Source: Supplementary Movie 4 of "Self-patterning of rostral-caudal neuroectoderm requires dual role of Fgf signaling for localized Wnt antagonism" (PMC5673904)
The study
The authors grow mouse embryonic stem cells (ESCs) as floating 3-D aggregates in a chemically defined medium, where they become neuroectoderm, and test what Fgf and Wnt signalling do in its rostral-caudal patterning.

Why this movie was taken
It is a test of a Wnt reporter line. Rax::GFP ESCs carry 7TCF::Cherry, in which a TCF-responsive promoter drives mCherry, intended to report canonical Wnt signalling. The Wnt agonist CHIR99021 (a GSK-3ß inhibitor; 3 µM according to the methods) was added and samples were filmed for about 24 h. Part 1 shows ESCs, 1 frame per 15 min; part 2 shows a day-4 aggregate, 1 frame per 40 min. Left panel: DIC merged with mCherry (red); right panel: mCherry alone. GFP is not shown. A printed clock, read as hours:minutes, starts at 00:00 in part 1; the last usable frame, in part 2, reads 21:20. Each part appears to have its own time course. No untreated control is described for the movie, and no scale is given.

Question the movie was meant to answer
Does the red reporter signal change after CHIR99021 is added to ESCs and to a day-4 aggregate, and if so, when and where?

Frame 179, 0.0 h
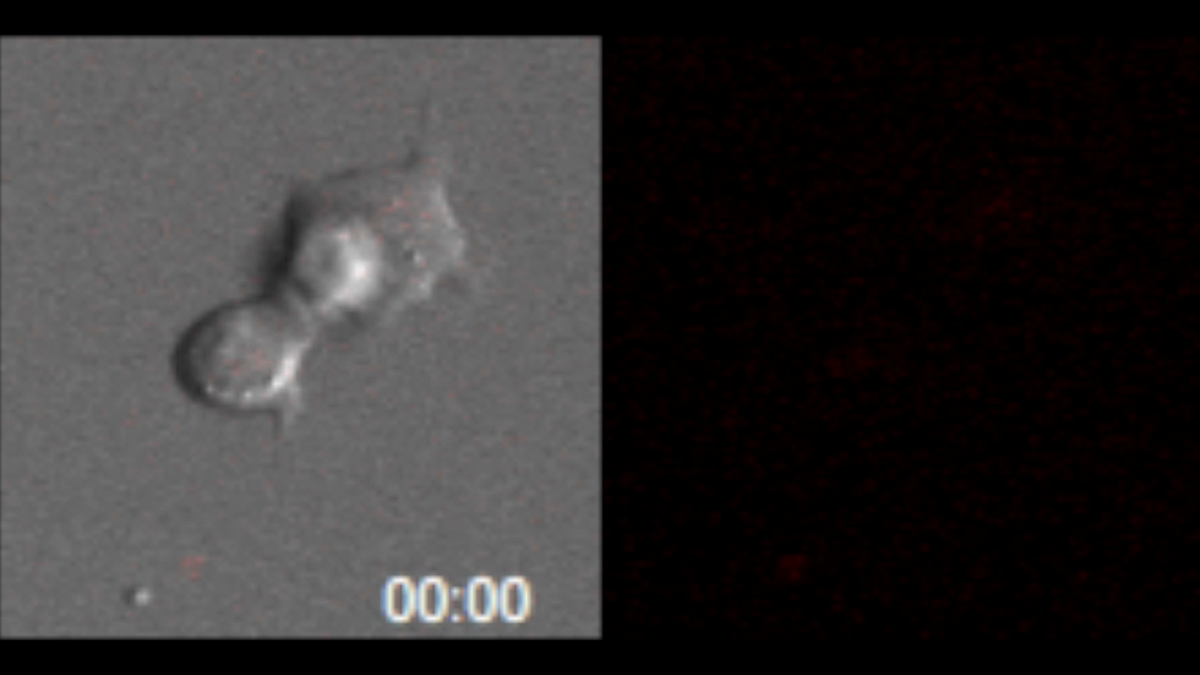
These are a few mouse ESCs, attached and touching one another, carrying a reporter of the last step of canonical Wnt signalling. Without a Wnt signal, the destruction complex (Axin, APC, CK1 and GSK-3ß) phosphorylates ß-catenin and sends it to the proteasome, so TCF sites stay mostly repressed. CHIR99021 inhibits GSK-3ß, which should let ß-catenin accumulate, enter the nucleus and drive mCherry from the TCF-responsive promoter. Because the drug acts inside the cell, below the receptors, the test asks whether cells can respond to ß-catenin, not whether they make or sense Wnt ligand. mCherry must also be transcribed, translated and matured, so its signal should trail pathway activation, probably by hours, and its stability makes it a poor guide to shut-off.

At the start the reporter is essentially silent. mCherry over the cells barely exceeds the noise, and an equally faint patch lies off the cells, so even low basal activity cannot be claimed. The cells look viable: two bodies are rounded, while their neighbour spreads a thin, ruffled sheet with fine protrusions, suggesting active actin and adhesion to the substrate. This dark state is the only baseline, since no untreated ESCs are shown.

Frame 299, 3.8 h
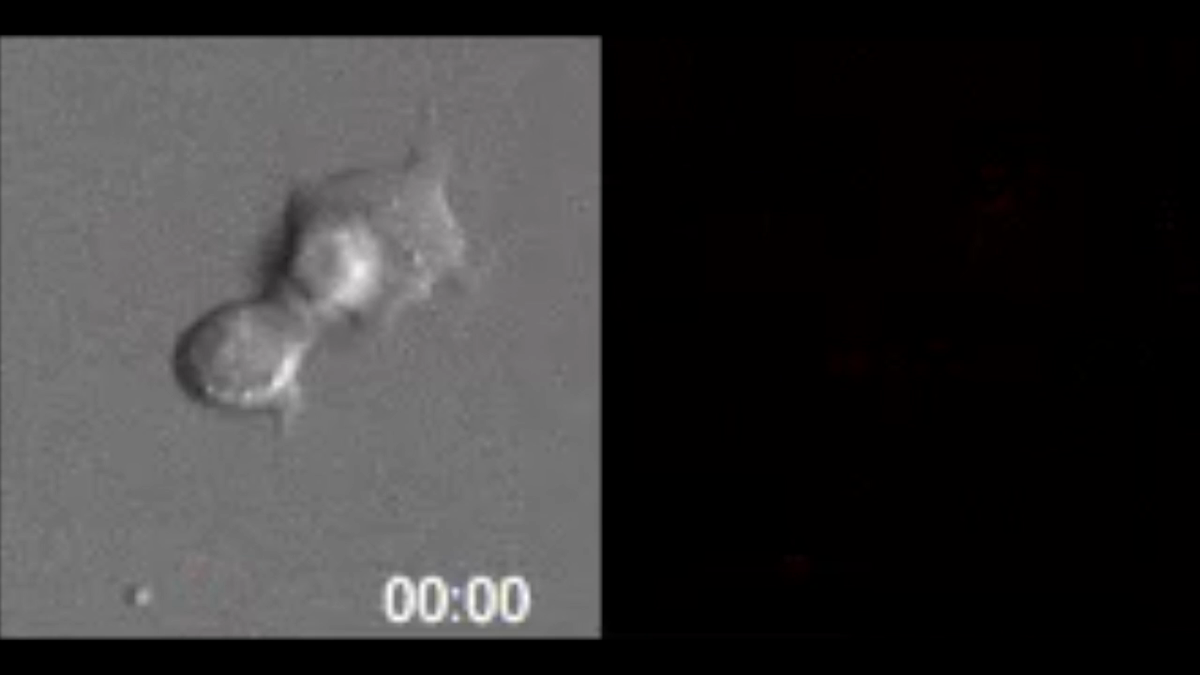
No biological time has passed here, so the cells have not yet had a chance to answer CHIR99021. The clock still reads 00:00, and all the ESCs keep the same outlines, cell-cell contacts and fine protrusions. A living, spread ESC remodels its actin-driven edge within minutes and would not hold every ruffle unchanged for nearly four hours, so this is the opening image held on screen, and the 3.8 h label should be ignored.

mCherry remains at background: the slightly smoother, darker fluorescence comes from video compression and does not show reporter loss. The reporter's silence here therefore says nothing about how long ß-catenin takes to accumulate or mCherry to mature, and it is not evidence for a slow response or for a failure to respond. It simply remains the same starting baseline, and any lag should be counted from when the clock begins to advance.

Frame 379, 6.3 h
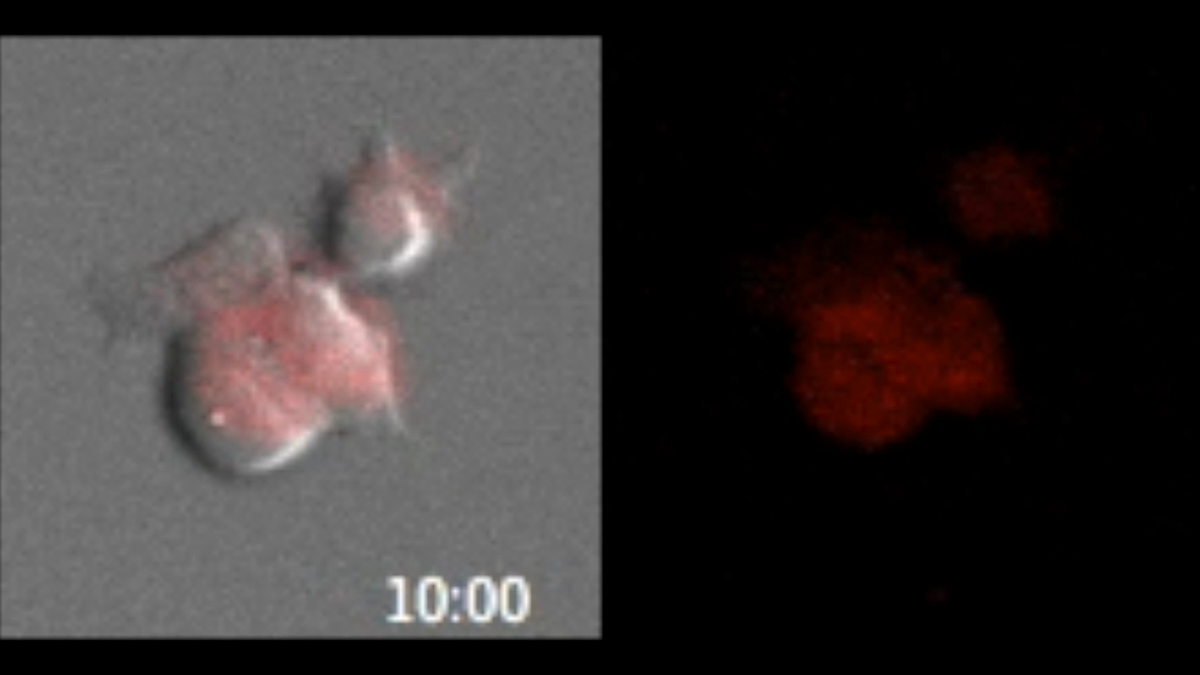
The ESCs have now switched on the TCF reporter, several hours after the clock starts. mCherry stays near background through 03:15, stands out over the cells from about 04:00 and climbs steadily to 09:15. The cells are flat and spread throughout that rise, so it reflects accumulating protein rather than thickening cells. The delay fits the expected chain of ß-catenin stabilisation, transcription, translation and mCherry maturation, although the movie shows only the last product, and without untreated cells it cannot prove that CHIR99021 caused it.

The response is general but uneven: upper and lower parts of the cluster start about equally, but by 09:15 the lower part is nearly twice as bright, perhaps through differences in ß-catenin activity, transgene expression or cell thickness.

One ESC very probably divides before any reporter appears: a smooth sphere at 00:30 becomes two smaller spheres pressed together at 00:45, which flatten by 01:15. The cells then spread and close the gap between them. After 09:30 they abruptly retract into compact, rounded bodies, through pre-mitotic rounding or stronger contractility. By 10:00 their outline area has shrunk by about a third and the total captured mCherry has fallen, so the last brightening is geometric.

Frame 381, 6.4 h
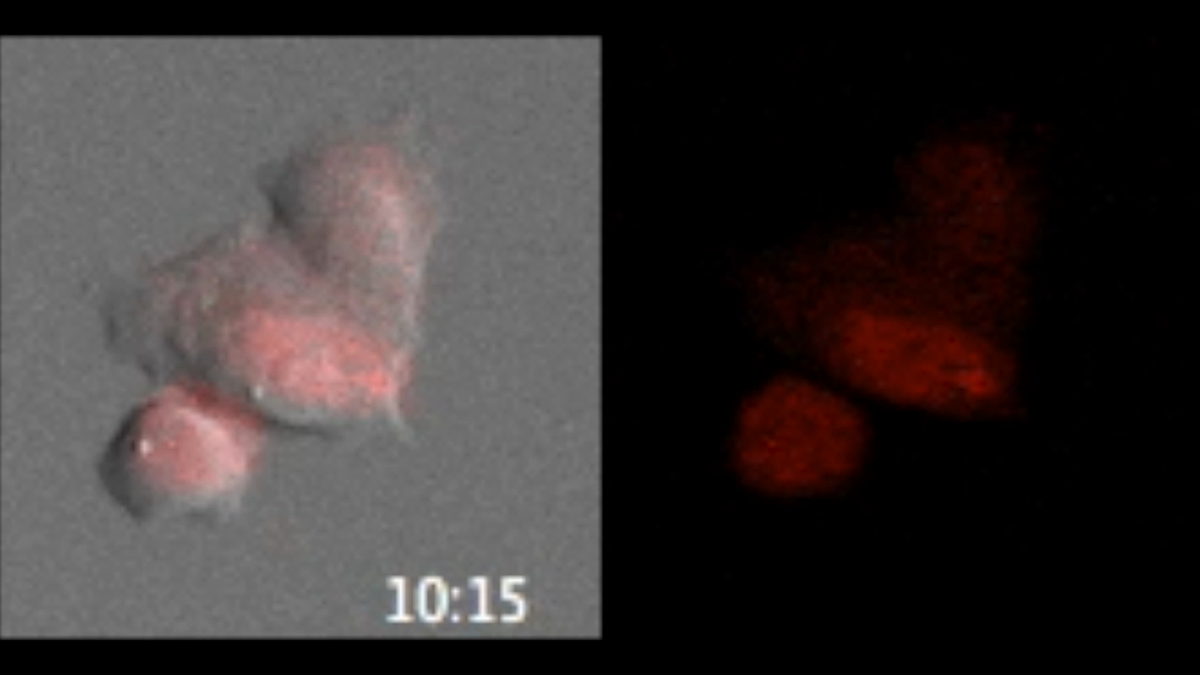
The large rounded ESC may have divided, although the 15 min gap hides any cleavage furrow. At 10:00 it sat against a wedge-shaped neighbour. By 10:15 a smaller round cell lies outside the cluster, and an elongated, similarly bright body lies beside it. Cytokinesis fits this speed and the smaller sphere, and would favour mitotic rounding for that cell. However, two strongly reporting bodies are present both before and after, and the wedge keeps its fine spike at the same place, so the round cell may instead have slid outward while its neighbour reshaped.

The upper cell has flattened and rejoined the group without visibly dividing, so its rounding was more likely a brief actomyosin contraction, relaxed as the edge re-spread.

mCherry over this upper cell had brightened as it rounded and now dims only by about a tenth as it flattens. Changes this fast reflect shape and focal plane, not gain or loss of so stable a protein. The two brighter cells keep their signal. If they are daughters, they simply inherited it, so no new step in Wnt response can be read here.

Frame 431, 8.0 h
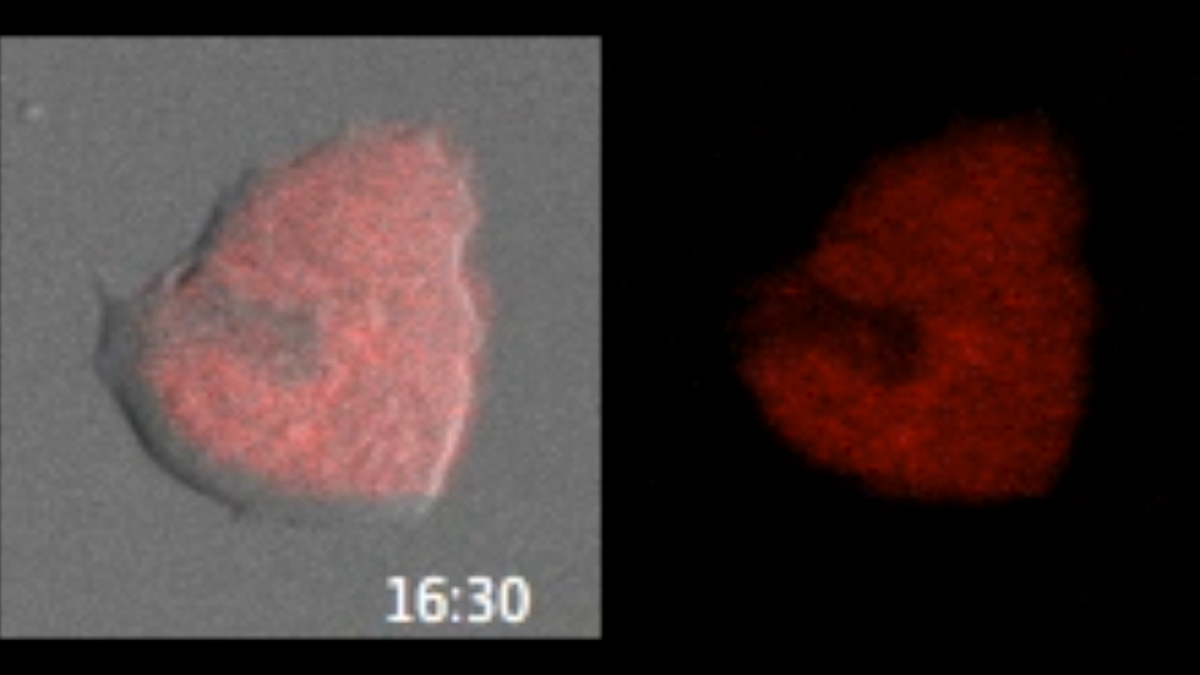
The ESCs are still accumulating mCherry, and the weakly reporting upper part of the cluster is now catching up. The rounded cell re-spreads and rejoins by 11:15, and the lower cells dim by about a tenth as they flatten. The upper region hardly changes until about 13:00, then brightens without shrinking, faster from 14:15, and reaches about four-fifths of the lower region by 16:30. The lower cells regain and pass their earlier brightness while still spread, so total reporter has probably risen, consistent with sustained TCF-driven transcription, although thickening during packing could contribute. The earlier upper-lower difference was therefore largely one of timing or rate, not of an inability to respond.

A strongly reporting cell at the lower edge rounds up between 12:15 and 12:45. At 13:00 the edge parts in a deep notch with a small rounded body on each side, and it closes again by about 13:30. That sequence fits a division, with both bodies keeping the reporter, though a brief contraction cannot be excluded.

One wedge between the bright cells stays dim. DIC shows cell material there, with a rounded body bulging from it around 14:00, so it is probably a low-reporting cell, not a gap. The cells otherwise form a smooth-edged colony with indistinct boundaries, probably through E-cadherin adhesion, which CHIR99021 may or may not have strengthened.

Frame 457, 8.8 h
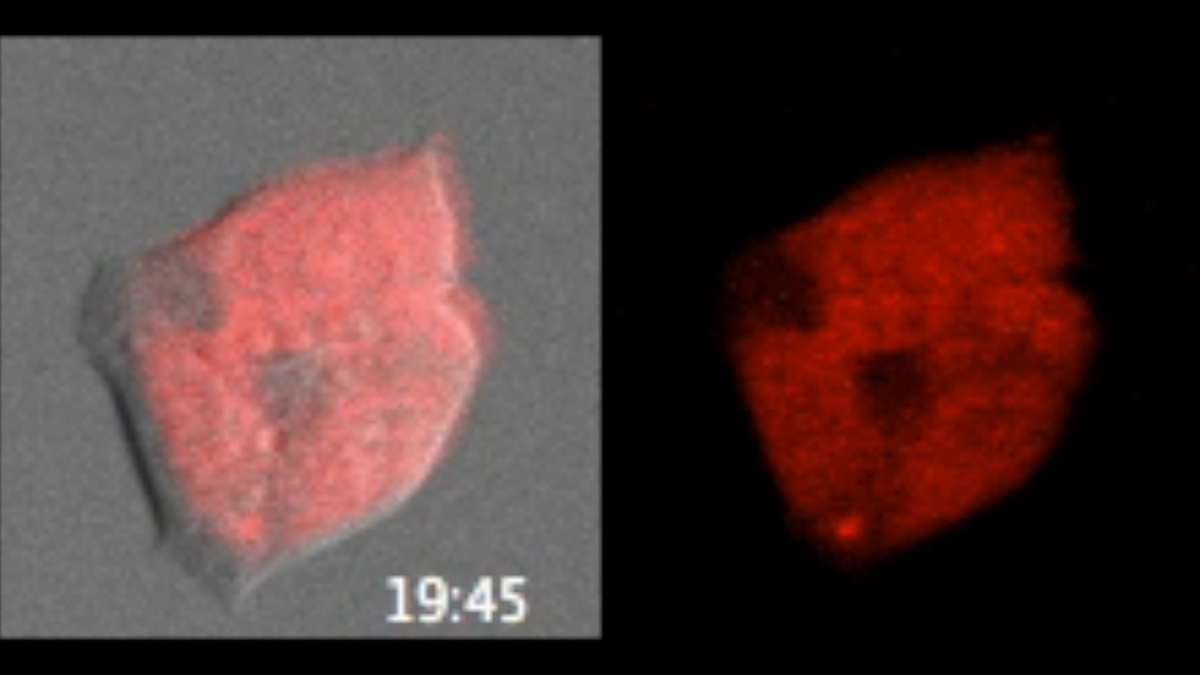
The ESCs keep building up reporter more than 16 h after the clock started. mCherry rises gradually across upper and lower cells while the colony stays spread and similar in outline area, so accumulation is more likely than compaction. The upper cells now match or exceed the lower ones, which strengthens the view that they were delayed responders. Continued TCF-driven synthesis fits, but with so stable a protein the rise cannot show whether pathway activity is itself increasing.

The dim wedge narrows and, between 18:15 and 18:45, separates into an outer and an inner patch as reporting cells meet between them. DIC shows material in both, so they may be two poorly reporting cells, perhaps daughters, or one region partly covered by neighbours; no division is visible.

The colony also draws out a pointed lower corner, probably by actin-driven protrusion and tension. Bright puncta appear from 17:45, recurrently near that corner; they may be mCherry in lysosomes or aggregates, and do not mark local Wnt activity.

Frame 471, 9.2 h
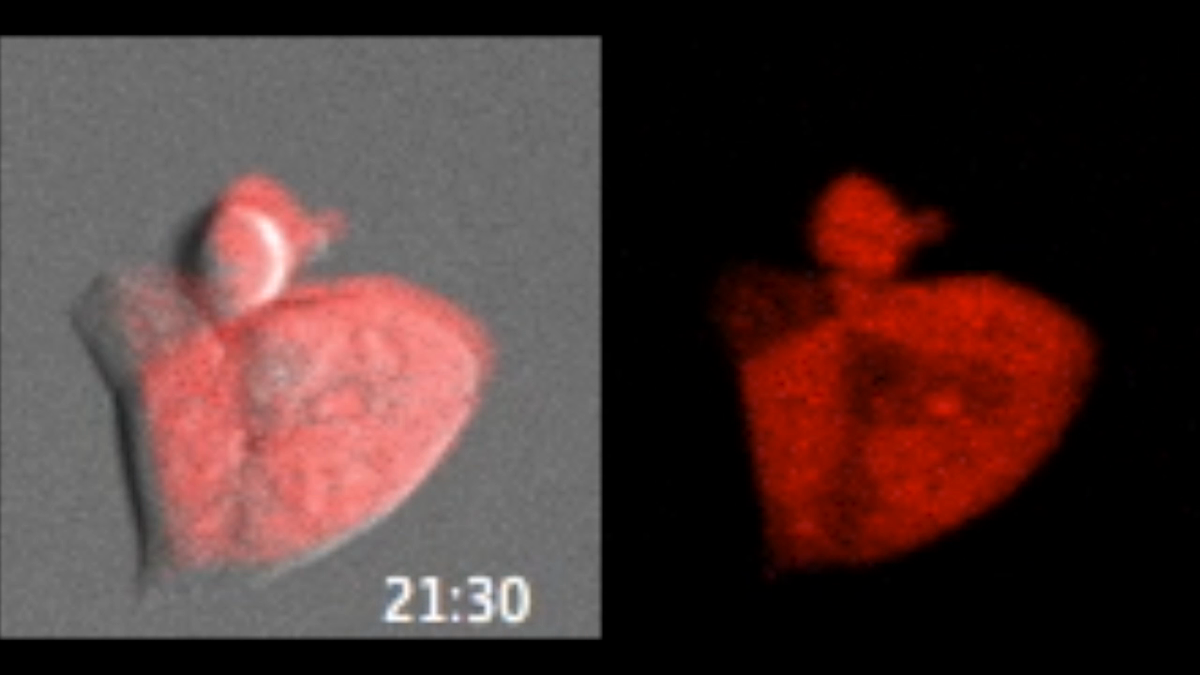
The upper ESC has abruptly pulled in and rounded up, while the cells beneath it stay spread and keep reporting. It holds its broad, flat shape through 20:45, is a smooth dome by 21:15, and by 21:30 is a compact sphere, still touching the colony, with a short side projection. That speed points to actomyosin contraction with loss of adhesion, as in mitotic rounding; early death or another brief contraction, as this region showed before, is also possible. The projection could be a bleb or a retracting remnant. No division or fragmentation is visible.

Its slight brightening is probably geometric. The lower cells, however, brighten modestly while still spread, so accumulation probably continues there.

Retraction exposes the outer dim patch as cell material with weak but detectable mCherry, favouring a low-reporting cell. The inner dim zone instead broadens sideways, so it is not steadily being filled or covered. Puncta now also appear beside it, so they are not specific to the lower corner.

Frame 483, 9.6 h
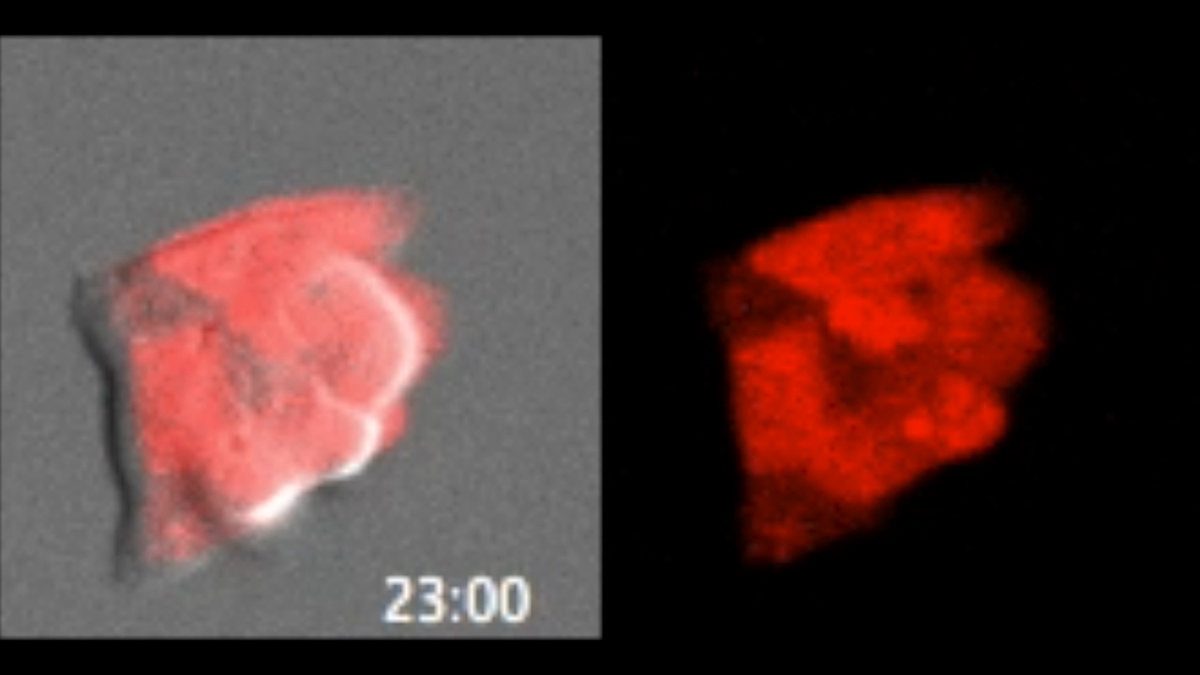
The ESCs enter a burst of shape change, with one probable division, while retaining mCherry. By 21:45 the upper sphere has re-spread as one cell with a ruffled edge, which argues against death and favours another brief actomyosin contraction, although a fast, hidden mitosis remains possible.

The lower cell then rounds: the colony edge notches at 22:15, a sphere bulges out by 22:30, and at 22:45 two smaller bodies occupy roughly its place, becoming two flatter lobes by 23:00. Cytokinesis fits, but no furrow is seen, and large blebs or neighbours could mimic daughters. One body lacks clear mCherry at 22:45, probably because it lies out of focus. The left-hand cell also draws into an oval at 22:30, then re-spreads, while the right-hand cell gains a sharp outline at 22:45 and stands up as a dome by 23:00. Rounding thus passes from cell to cell within about an hour, as contraction or successive mitoses could produce.

The colony's total captured mCherry is about the same at 22:00 and 23:00, while its area shrinks by a tenth, so the 23:00 brightening comes from bunching and does not show faster TCF-driven synthesis. The outer and inner dim patches join into one band around 22:00–22:15, favouring a single low-reporting cell, or two touching ones, partly overlain by bright neighbours. One punctum persists throughout, consistent with a stable lysosome or aggregate.

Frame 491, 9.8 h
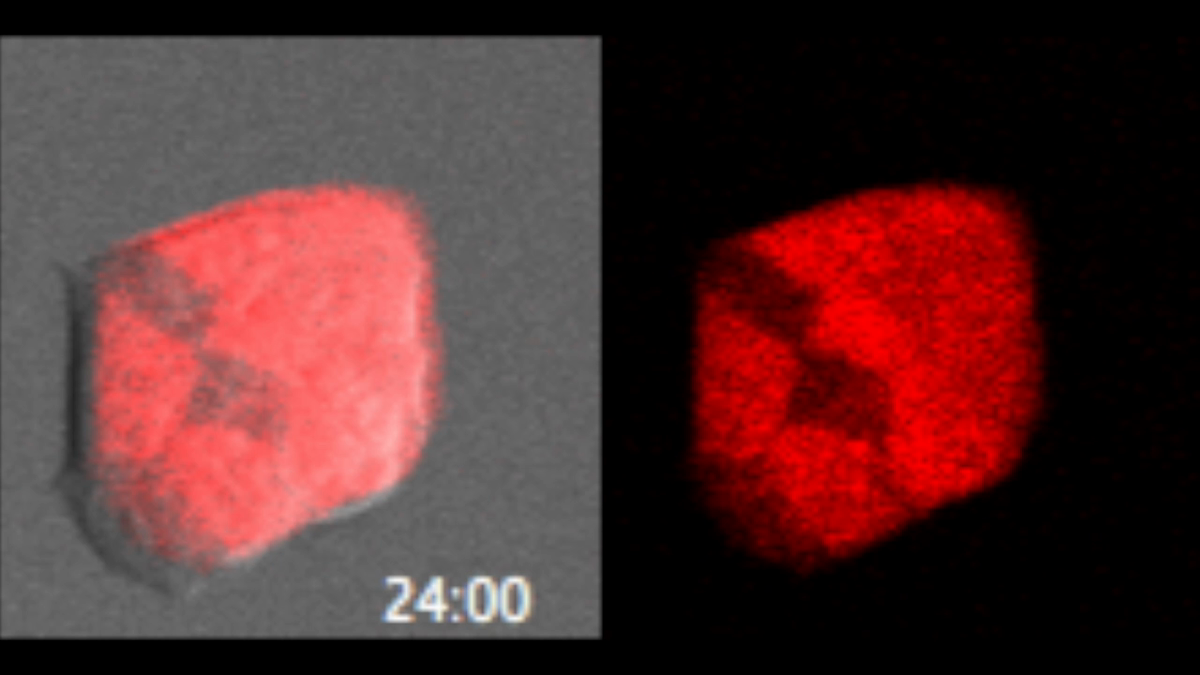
The ESCs relax from their burst of shape change and rebuild a continuous epithelial-like edge, keeping their mCherry. The rounded bodies flatten by 23:15, exposing a deep cleft between the upper cell and the right-hand lobe; the cleft narrows by 23:30, closes by 23:45 and leaves a smooth rim by 24:00. Closure within half an hour suits actin-driven spreading followed by cadherin adhesion and a contractile margin, though neither molecule is seen. Re-spreading fits daughters after mitosis, but the two bodies cannot be traced individually, so division stays unproven.

The low-reporting band pinches back into outer and inner patches as bright neighbours meet across it. This reversibility supports changing overlap, not a change in TCF activity. The lower-left corner also stays dim over visible cell material, either a thin lamella or another weak reporter.

mCherry remains high across most of the spread colony at 24 h, so the earlier gain was not merely rounding. The grainier final signal is probably compression and shows no new induction.

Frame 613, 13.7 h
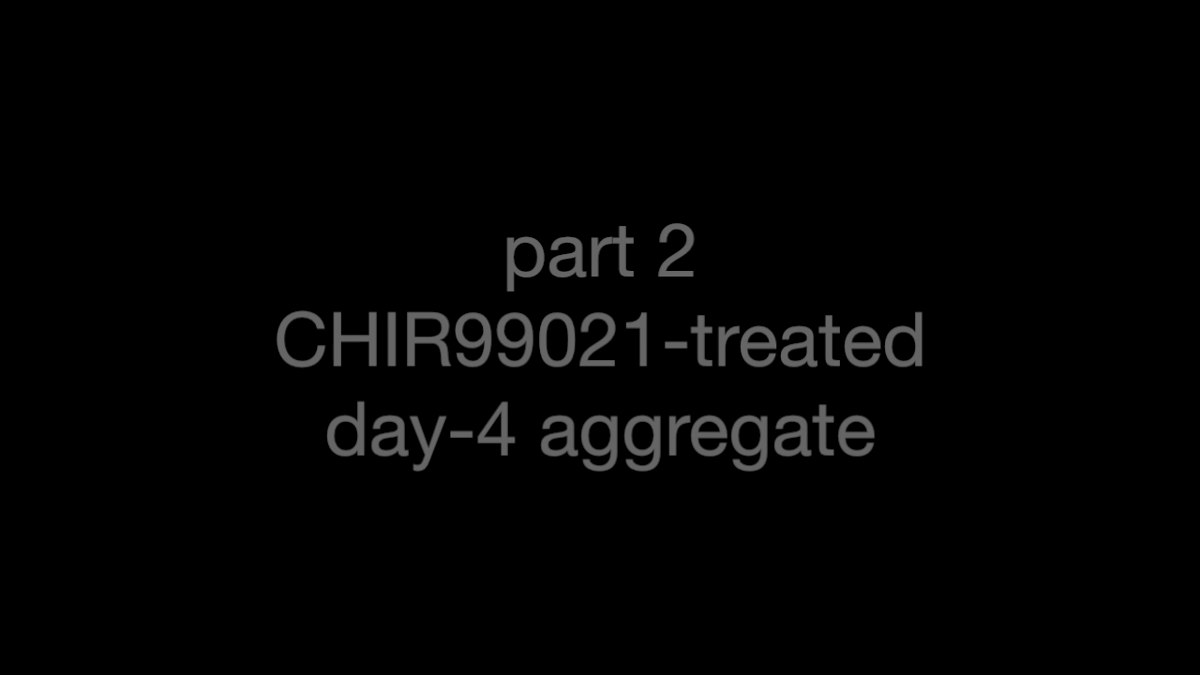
The ESCs give no further biological information here: the colony is held unchanged at 24:00, and the movie then passes to its second specimen. The disappearance of mCherry is therefore not reporter shut-off. Part 1 ends with ESCs that went from silent to broadly reporting under CHIR99021, apart from a few weakly reporting areas.

The title announces a treated day-4 aggregate, a different sample with its own clock and, presumably, its own baseline. Its cells should be on the way to neuroectoderm, so the question becomes whether they can still turn stabilised ß-catenin into TCF-driven transcription. In vertebrate embryos, Wnt signalling promotes caudal neural identity, which is why a reporter that works in this tissue matters.

CHIR99021 is small and should diffuse inward, so a patchy response would probably reflect differences in cell state or transgene expression. However, thick tissue also scatters light, so a dim core need not mean unresponsive cells.

